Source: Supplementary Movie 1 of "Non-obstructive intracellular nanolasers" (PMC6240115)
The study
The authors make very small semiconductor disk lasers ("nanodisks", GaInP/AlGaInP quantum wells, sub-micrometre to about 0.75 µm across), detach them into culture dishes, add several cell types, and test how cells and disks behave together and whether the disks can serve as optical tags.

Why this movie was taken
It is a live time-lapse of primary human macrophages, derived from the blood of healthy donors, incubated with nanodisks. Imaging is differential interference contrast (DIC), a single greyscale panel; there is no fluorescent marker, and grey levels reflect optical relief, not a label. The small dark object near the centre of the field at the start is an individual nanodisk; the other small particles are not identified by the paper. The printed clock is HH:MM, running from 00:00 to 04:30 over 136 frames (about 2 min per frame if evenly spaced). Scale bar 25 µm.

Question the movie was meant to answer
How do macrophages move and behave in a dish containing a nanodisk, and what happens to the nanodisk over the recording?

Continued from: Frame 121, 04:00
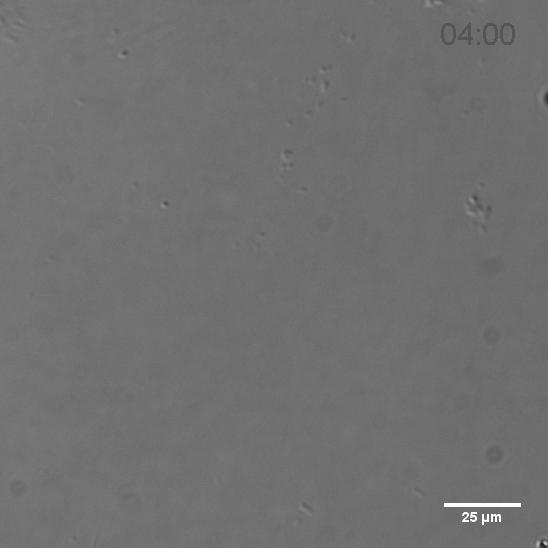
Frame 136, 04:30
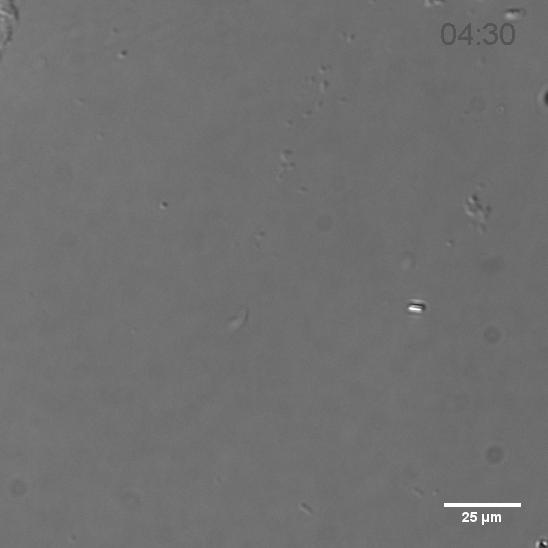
The field stays almost free of macrophages for most of this interval, and the nanodisk is not left behind at its original site. The disk had stayed put for nearly two hours, vanished as the compact macrophage touched it, and very probably left in that cell's tail, so removal by the cell is well supported. Whether it was engulfed or held on the surface is not resolved by these images.

Between about 04:06 and 04:16 a cell process with fine parallel spikes re-enters by about 10 µm where the tail had left, flickers and withdraws. It is probably the same macrophage still protruding just out of view, though it carries no visible disk. By 04:28 a thick, textured cell edge re-enters at the corner where the neighbour had left striations, reaching about 18 µm along the border but only some 6 µm into view by 04:30. It is probably the same neighbour protruding again, though a new arrival is possible.

The remaining track dots hold their positions, as expected of adherent residue. Other particles come and go with no cell near them, so drift in the medium clearly occurs, but the dots that were lost from the tracks are those the compact cell crossed. This favours gathering. A refractile object present at 04:30 is about 6 µm long, too large for one nanodisk, and is probably floating debris.

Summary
Macrophages move by coupling actin-driven protrusion, adhesion and, probably, actomyosin contraction. Here the coupling takes two forms. The spread macrophage glides on a broad lamella (00:00–00:34), then repeatedly builds and loses fronts, its granular interior shifting with each change of polarity. The compact macrophage throws out short-lived veils and arms and is often stretched between two opposed ends. It travels when one end yields: its far end withdraws nearly 40 µm between 01:42 and 01:52, and its front swings up to the nanodisk by 01:56. An arm reaches the disk at 01:58, and by 02:00 the disk is no longer visible on the dish. A granule with the disk's size and optical relief shows in the cell by 02:14. The cell reverses polarity (02:06–02:26), stretches again (02:38), then runs out of view, with this granule riding in its tail throughout. The tail stays anchored from about 03:14 to 03:48, recoils by 03:54 and is gone by 04:00.

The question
The movie largely answers this. Macrophages migrate by repeated protrusion, retraction and repolarisation, and the compact one moves on after contact without obvious impairment. The disk stays put through 01:56, is touched at 01:58, and its site is bare from 02:24. The disk-like granule, sometimes hidden but repeatedly recognisable, is carried with the cell and last seen about 104 µm away at 03:54. Capture and transport are therefore well supported. The authors describe this event as internalisation; the images fit that, but resolve no cup or phagosome, so holding on the surface is not excluded by DIC alone. Attraction is unproven, because one approach followed many reversals.

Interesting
1. Dotted residue disappears where the compact macrophage passed: near the disk by 02:38 and along the other track by 04:30, while unvisited tracks persist. It may be taking up membrane left by earlier cells; in other cell types, migrasomes left by migrating cells can be engulfed by their neighbours [PMC11473597]. Confidence is moderate to high that the cell clears the residue, lower that it ingests it. Labelling the residue's membrane and looking for it inside cells, with and without actin inhibition, would test this.

2. Loss of adhesion at one end, rather than protrusion, may limit when the compact cell travels (01:42–01:52, 02:48–02:52, and the late tail recoil). Confidence is moderate. In Dictyostelium, rear retraction can start migration away from a repellent and needs myosin II [PMC5863766]. Traction-force imaging with labelled adhesions, plus myosin II inhibition, should show whether force builds before release.

3. The particle over the spread macrophage closely matches the free disk in size and relief, and moves back and forth while following the granular cytoplasm (00:00–02:18). It is probably a second nanodisk already taken up: in other work, small phagosomes in macrophages move bidirectionally [PMC5719076]. Confidence is moderate to high that it is a disk, moderate that it is inside. Its laser spectrum would identify it; confocal imaging with membrane and lysosome markers would show whether it is inside.

